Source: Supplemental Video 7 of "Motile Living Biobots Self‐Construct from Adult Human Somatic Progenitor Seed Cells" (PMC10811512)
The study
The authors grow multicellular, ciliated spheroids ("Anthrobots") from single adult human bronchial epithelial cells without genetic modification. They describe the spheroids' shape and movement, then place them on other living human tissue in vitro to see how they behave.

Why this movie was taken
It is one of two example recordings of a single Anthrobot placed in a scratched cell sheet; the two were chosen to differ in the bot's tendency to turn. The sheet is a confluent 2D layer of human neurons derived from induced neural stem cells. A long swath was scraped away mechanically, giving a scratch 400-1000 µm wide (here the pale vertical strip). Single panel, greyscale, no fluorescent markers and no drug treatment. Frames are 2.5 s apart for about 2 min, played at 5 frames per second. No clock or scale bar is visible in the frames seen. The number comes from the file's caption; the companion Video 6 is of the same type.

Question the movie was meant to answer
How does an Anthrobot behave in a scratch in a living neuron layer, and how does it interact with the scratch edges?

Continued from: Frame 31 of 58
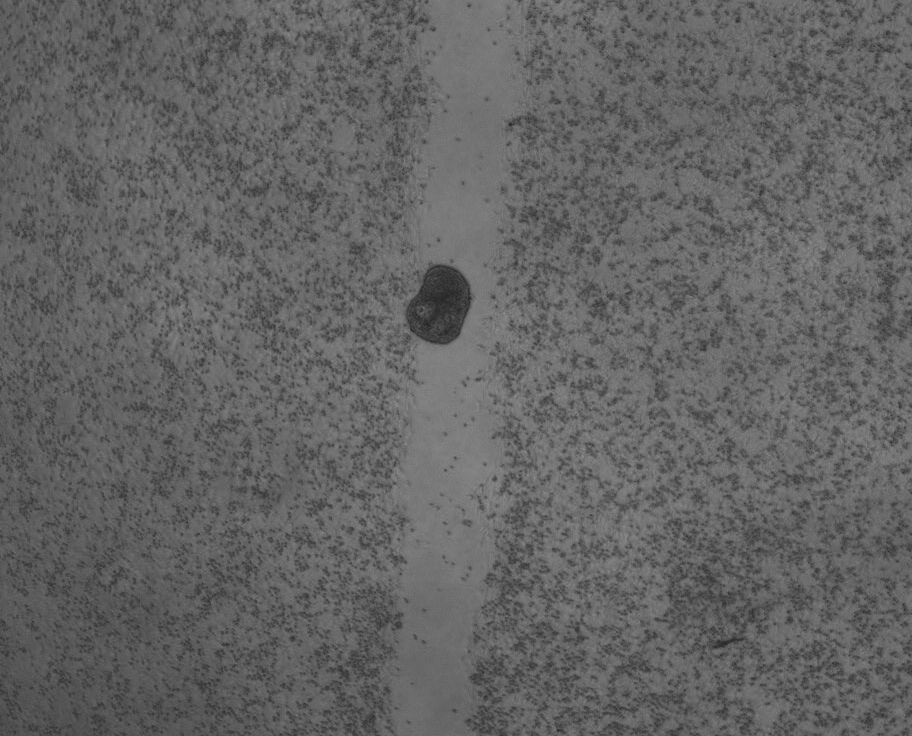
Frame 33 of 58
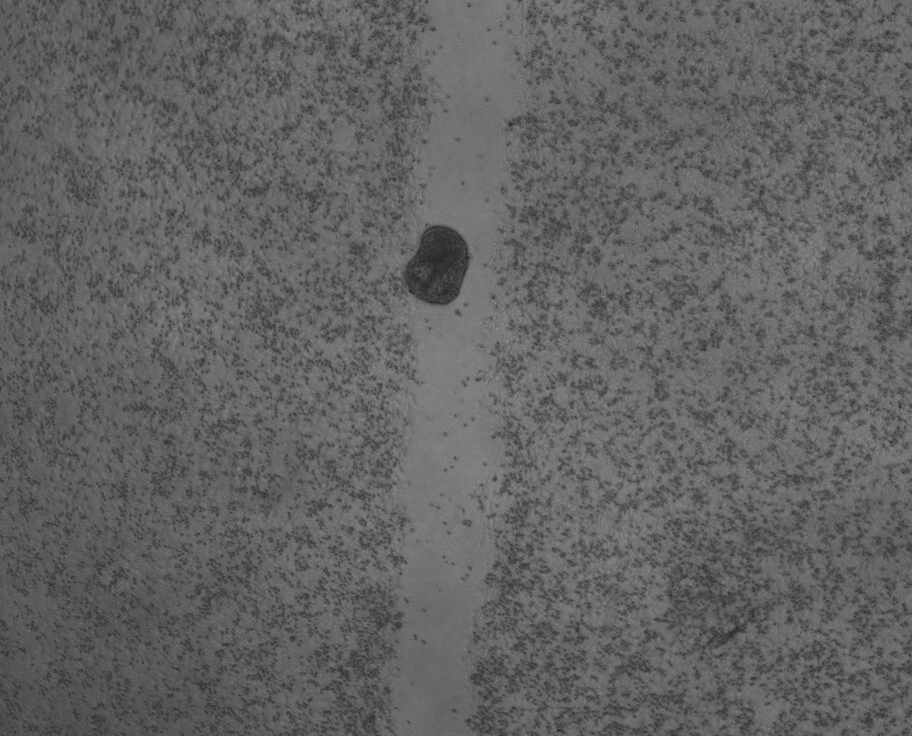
The Anthrobot keeps swimming along the wound and slows without turning: it covers over a quarter of the gap's width in the first 2.5 s, then about a sixth, or roughly 24 falling to 15 µm/s on the companion recording's scale. Its orientation barely changes and its overlap with the nearer neurons stays slight. Ciliary thrust probably fluctuates, or the underside meets more drag from cells or matrix on the floor of the gap.

The mid-gap cell cluster it ran onto now comes out at its rear, turned and about 13 µm, roughly one cell's width, from where it lay before. The bot therefore nudged it, but then left it behind, so the contact was too weak or brief to carry it off. This is the first loose object seen to move with the bot's passage; others it has covered stayed put. A small speck on its open-channel flank does advance with it; this may be stuck debris or part of the bot's surface. The neurons at both margins show no displacement.

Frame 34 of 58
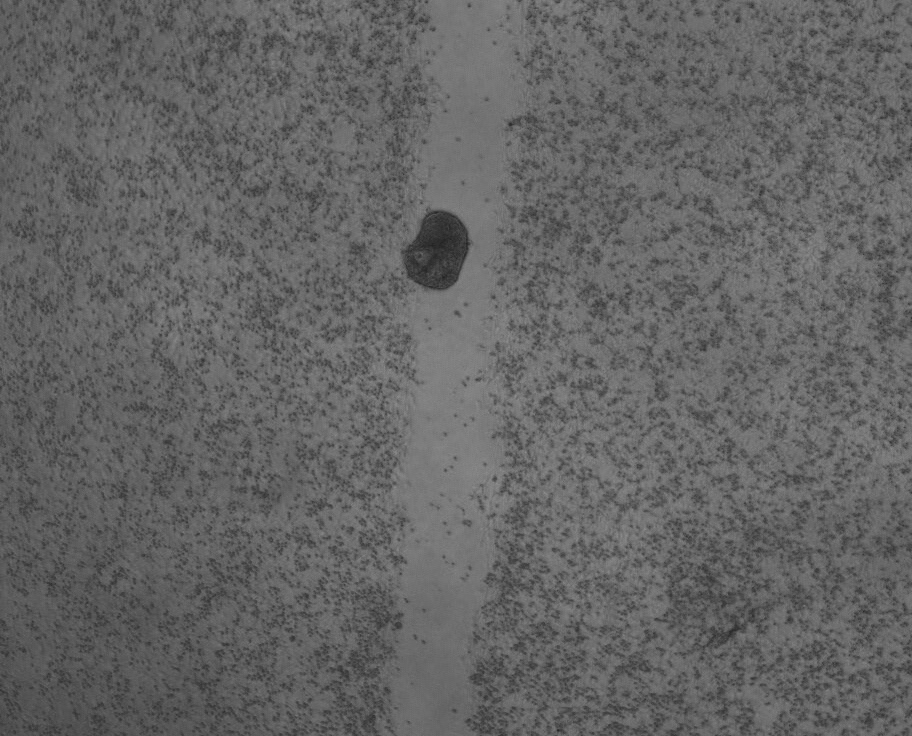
The Anthrobot keeps swimming along the wound at the slower pace, covering about a sixth of the gap's width, or about 15 µm/s on the companion recording's scale. It neither stalls nor turns its heading appreciably, so ciliary thrust still gives forward travel at a reduced but steady level.

The rear lobe seems to gain an angular tip at the nearer margin, but this is probably not a change in the bot. The tip lies where a small clump of neurons already sat at the edge, and the lobe now lies against or just over that clump, so the two merge in outline. The pale patches inside the body keep nearly the same places, which argues against any large roll or bending. The lobe is thus touching, or passing just above, identifiable cells of the margin while the bot keeps its pace, so contact of this kind adds little drag.

The speck on the open flank moves with the body again, so it is probably attached. The neurons keep their places.

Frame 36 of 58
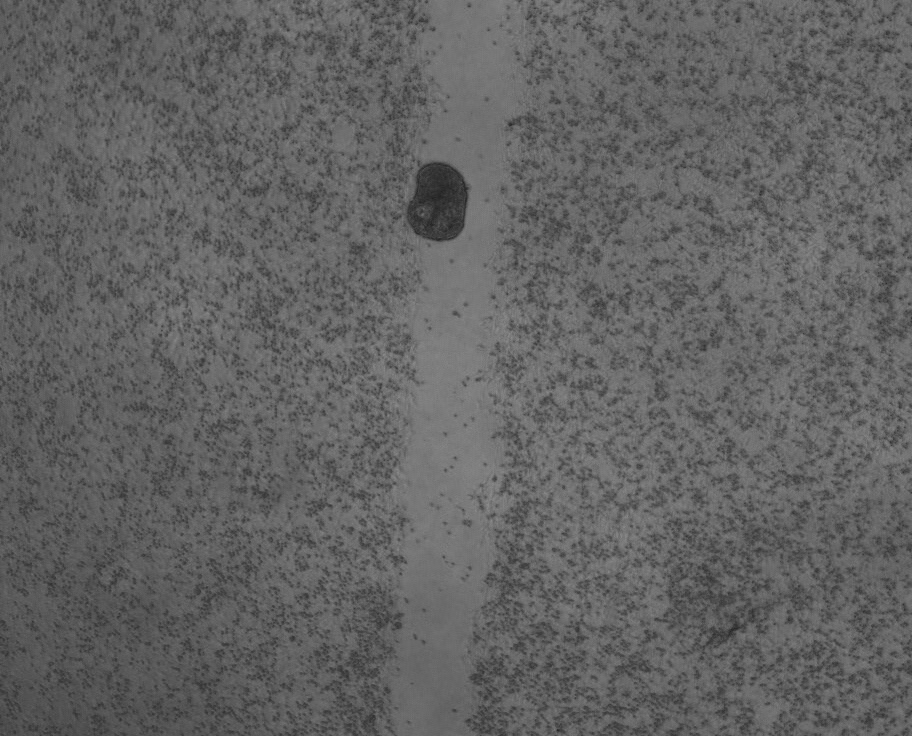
The Anthrobot turns toward the nearer margin and then surges out of its slow spell: it covers about a sixth of the gap's width in the first 2.5 s, then nearly two fifths. On the companion recording's scale this is roughly 15 rising to 33 µm/s, about as fast as its quickest opening step.

The front swings about 8° toward the margin while the bot is still slow, then about 6° more during the surge, and the attached speck on the open flank moves forward with the turn. The earlier stall at this edge ended with a turn away, so release from edge drag by pivoting explains this recovery less well. Ciliary thrust probably rose, perhaps first on the open-channel side, which would turn the body inward before speeding it up; less drag beneath the body is also possible.

The rear lobe has moved clear of the clump of margin cells it lay against and again shows its plain bean-shaped outline. That clump remains where it was, as do the other neurons, although the lobe still slightly overlaps the edge.

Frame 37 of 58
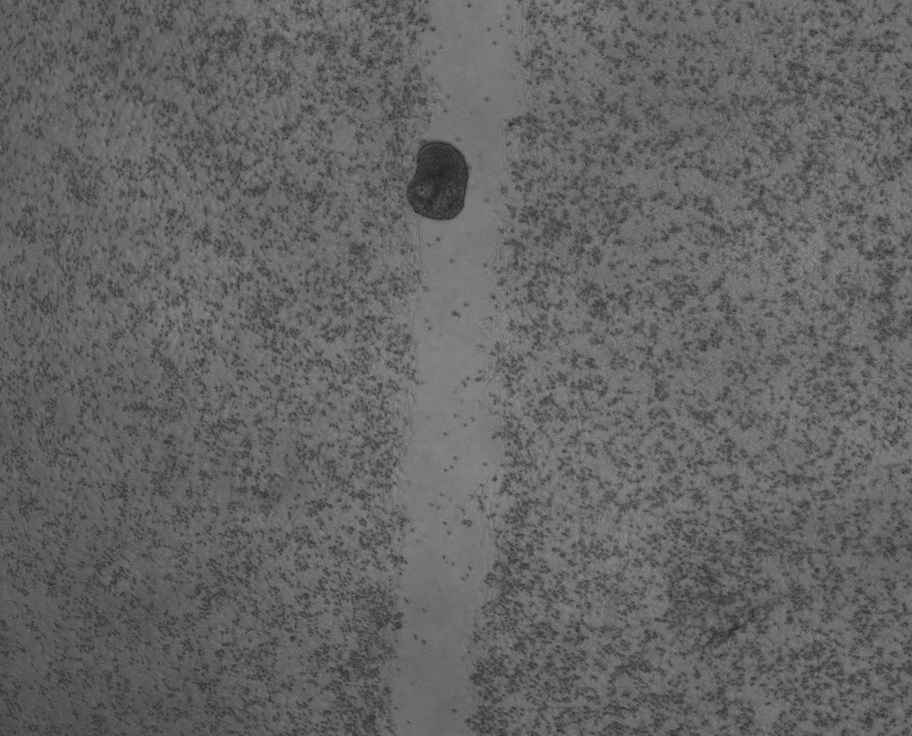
The Anthrobot eases off after its surge: it covers about a quarter of the gap's width, down from nearly two fifths, or roughly 21 µm/s on the companion recording's scale. The peak lasted only one step, so it was probably a brief burst of ciliary thrust or a moment of lower drag, not a lasting change in swimming.

The swing toward the nearer margin has stopped. The body moves almost straight along the wound, and the attached speck and pale interior patch keep nearly the same places on it, so there is little roll or rotation.

The rear lobe still slightly overlaps the nearer edge without stalling, so contact there, if any, adds little drag now. The margin just passed and the particles in the wake stay in place, again showing no visible pulling on the wound.

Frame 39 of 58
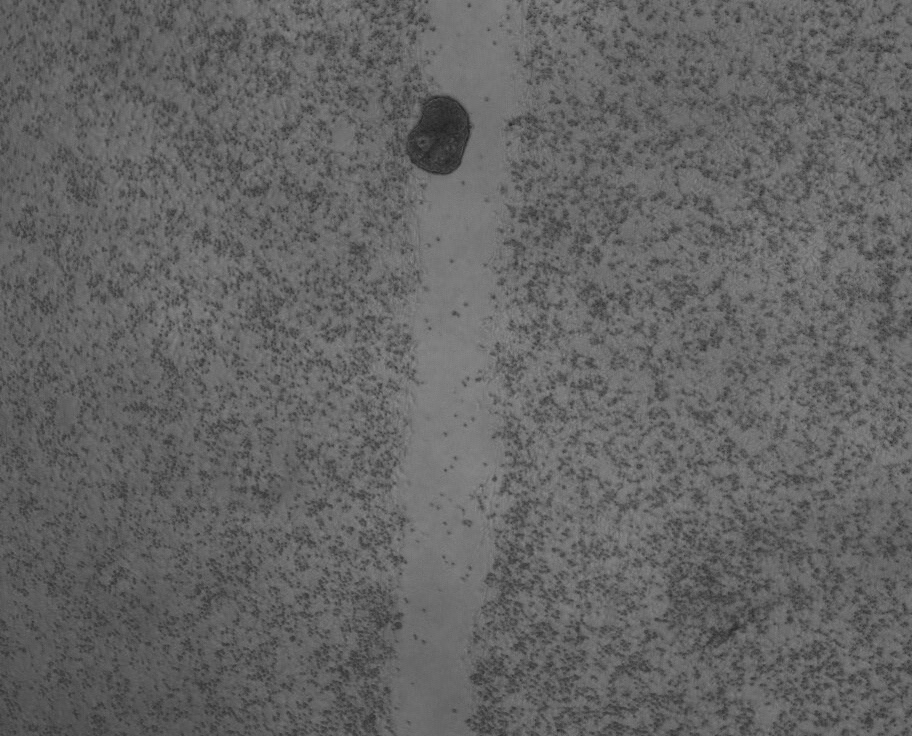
The Anthrobot keeps swimming strongly and now steers away from the nearer margin without first slowing. It covers about a quarter of the gap's width in each step, roughly 22-24 µm/s on the companion recording's scale. It tips a few degrees more toward the margin in the first step. In the second its front swings about 12° toward the open channel, roughly undoing the turn made around the surge, while the attached speck shifts rearward relative to the front.

Earlier turns away from this edge came during or just after near-stalls, so steering does not require a strong catch. Slight drag on the rear lobe, still over the neurons, could pivot the moving body; a small shift in the balance of ciliary thrust could do the same.

The turn roughly matches the channel's slant, which fits guidance by the edge but does not prove it. The margin here juts out, so the overlap grows to about a quarter of the body's width at no cost in speed. The uncovered neurons stay in place.

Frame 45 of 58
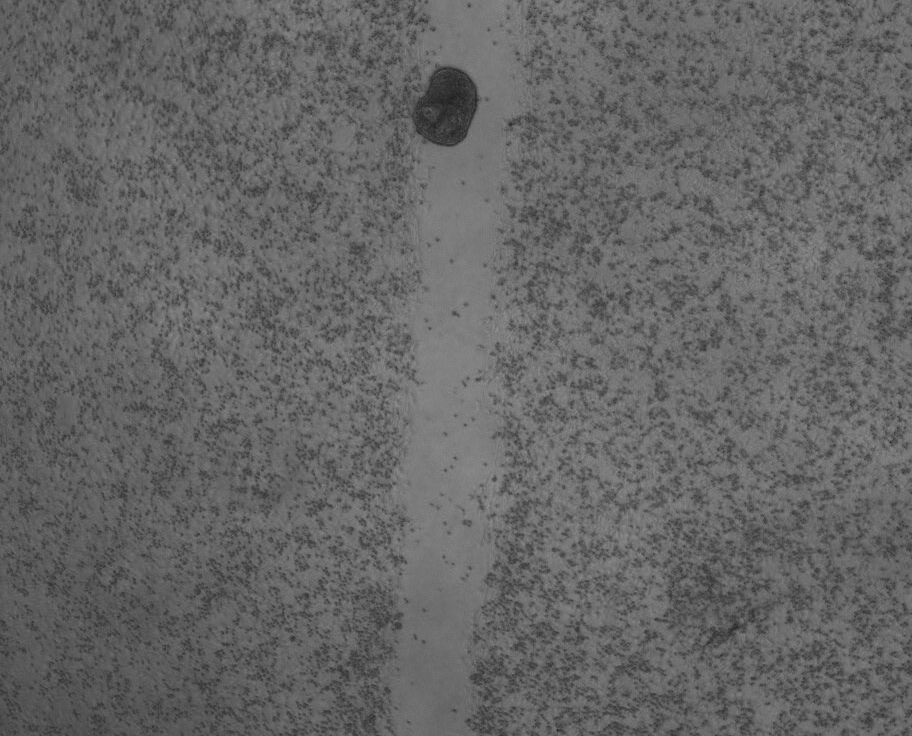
The Anthrobot brakes abruptly and comes almost to a halt at the nearer margin. Over 15 s it gains only about a third of the gap's width, a distance it recently covered in one or two steps. It moves in jerks: two slow steps, a near-stop, one more short advance, then almost no movement for the last 5 s. On the companion recording's scale, speed ranges from about 12 µm/s to almost zero.

The front turns up to 10° further toward the open channel, then eases about halfway back, and the body shifts slightly inward, though the rear lobe still covers the edge by about a quarter of the body's width. It ran fast at similar overlap just before, so the amount of overlap does not by itself set the drag. A local catch on a cell, neurite or matrix, slipping and gripping again, would fit the jerks; so would waning ciliary thrust.

Loose particles suspended elsewhere in the field keep drifting at about 4 µm/s in roughly the bot's direction. A bot that merely lost thrust might be expected to drift with them, so something probably holds it, although flow near the floor may be slower. The adjacent neurons do not shift, so any grip exerts little visible pull.

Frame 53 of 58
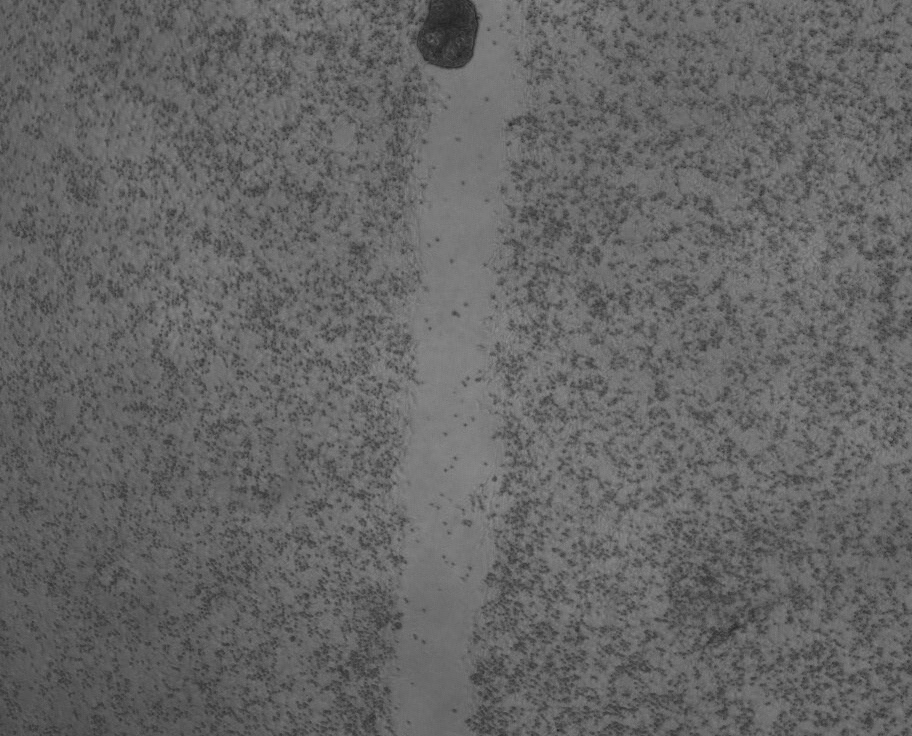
The Anthrobot stays almost motionless for another 12.5 s, then swims off along the wound at its earlier speed. Over the next 5 s it covers a little over half the gap's width, then about a third in the final 2.5 s, or roughly 19 rising to nearly 30 µm/s on the companion recording's scale. The long stop was therefore reversible, without lasting adhesion.

The bot turns no more than a few degrees while stopped. As it leaves, its front swings about 12° toward the nearer margin, opposite to the turn that ended the first stall, and then about 8° back, so turning away is not needed to break free. A jerk to one side and back as motion resumes fits sudden release of a small catch, but recovering ciliary thrust would also fit. The suspended particles kept drifting past throughout the stop, which favours a hold over a simple loss of thrust.

The rear lobe still overlaps the edge, and a loose cell exposed where the rear had rested lies where it was before. Contact underneath could have held the bot, though the frames cannot show this. The margin and its neurons are unchanged, and the front is now leaving view.

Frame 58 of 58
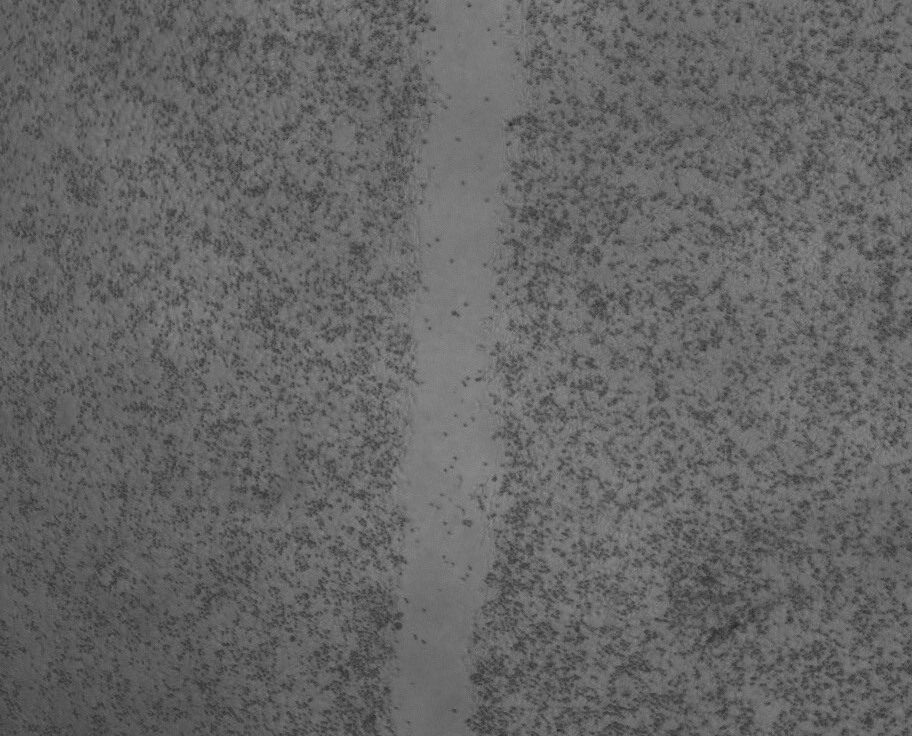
The Anthrobot completes its run by swimming out of view along the wound. Its rear advances about a quarter of the gap's width, slows to about a seventh in each of the next two steps, then clears the view by moving at least a fifth more. On the companion recording's scale this is roughly 22, then 13, then 20 µm/s or more. It neither stalls nor drifts sideways, so it has recovered fully from the long stop, though its thrust or drag still fluctuates.

Over the whole passage, stops included, it averaged about 14 µm/s. It stayed near one margin throughout and never crossed the gap. Suspended particles drift at about 4 µm/s along the wound and slightly toward that same margin, so a weak current may have helped to keep it there, but it is too slow to explain the bot's fast steps. Repeated slowing and small turns fit weak, reversible contact with the edge, but one passage cannot separate edge-guiding from drift, its own heading and thrust fluctuations.

The neurons it uncovered remain in place and the gap stays open. One loose cell on the fringe of the margin reappears a little less than a cell's width further along, so the bot nudges the odd unattached cell. About two minutes is too short to judge any effect on repair.

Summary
An Anthrobot swims because the multiciliated airway cells on its surface beat outward, driven by dynein, and push the body through the medium; cilia were not resolved here. This bean-shaped bot entered one end of a scratch in the neuron sheet at 0 s, travelled its visible length and left the view by about 140 s. The movie has no scale bar. On the bar in the companion recording, if the magnification is the same, the gap is about 200-240 µm wide and the bot averaged about 14 µm/s, with fast steps of 25-33 µm/s.

Its pace was uneven. It swam fast to 20 s, apart from a slowdown near 15 s, then nearly stalled at one margin from about 22 to 35 s. It recovered by 47 s, with part of its body over the neurons, and crept and pivoted outward from about 55 to 65 s. It then swam more freely, surging at about 87 s, almost stopped from about 105 to 122 s, and swam off. Swings of 10-25° largely cancelled. The margins did not visibly move and the gap stayed open.

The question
The movie answers this partly. In this passage the Anthrobot travels along the scratch rather than across it, stays near one margin and overlaps it with its flank or rear lobe (frames 15, 27, 40). It slows, stops and releases repeatedly (frames 10-20, 23-28, 39-53), so any attachment is brief. It neither drags nor visibly deforms the edge, and the gap is unchanged after it leaves (frames 1 and 58). Two loose cells were nudged by about a cell's width or less as it passed.

Whether the edge guides it remains unclear. Contact is not resolved, the bot fills about 70% of the channel, and its own heading or a weak current toward the same margin could give the same path. One bot with little net turning cannot show how turning tendency matters, and two minutes cannot test repair.

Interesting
1. The bot tends to be slower when more of it lies over the neurons, but the link is loose: it ran at full speed and nearly stalled at similar overlap. The bot in the companion recording is also stop-and-go. Its cilia may lose and regain coordination, or its underside may catch on cells or matrix. I am confident of the pattern, not the cause. High-speed imaging of beating with side-view microscopy, plus runs on bare plastic, would separate these.

2. During the long stop, particles suspended elsewhere kept drifting at about 4 µm/s in roughly the bot's direction while the bot stayed put. A bot that had only lost thrust might drift too, so I favour a weak hold on cells or matrix, with moderate to low confidence because flow near the floor may be slower. Tracer beads at the bot's height and cilia-arrested bots would test this.

3. One small cell cluster in mid-gap moved about 25 µm in the first 12 s, while the bot was more than three gap widths away, then stayed still until the bot ran onto it at about 70 s and shifted it by about 13 µm. A strip of debris lying on the distant sheet also shifted. Loosely held material moved by the same background current is the simplest reading of the early movement, with moderate confidence. Recordings of the scratch without a bot would show whether the flow is ambient or made by its cilia.

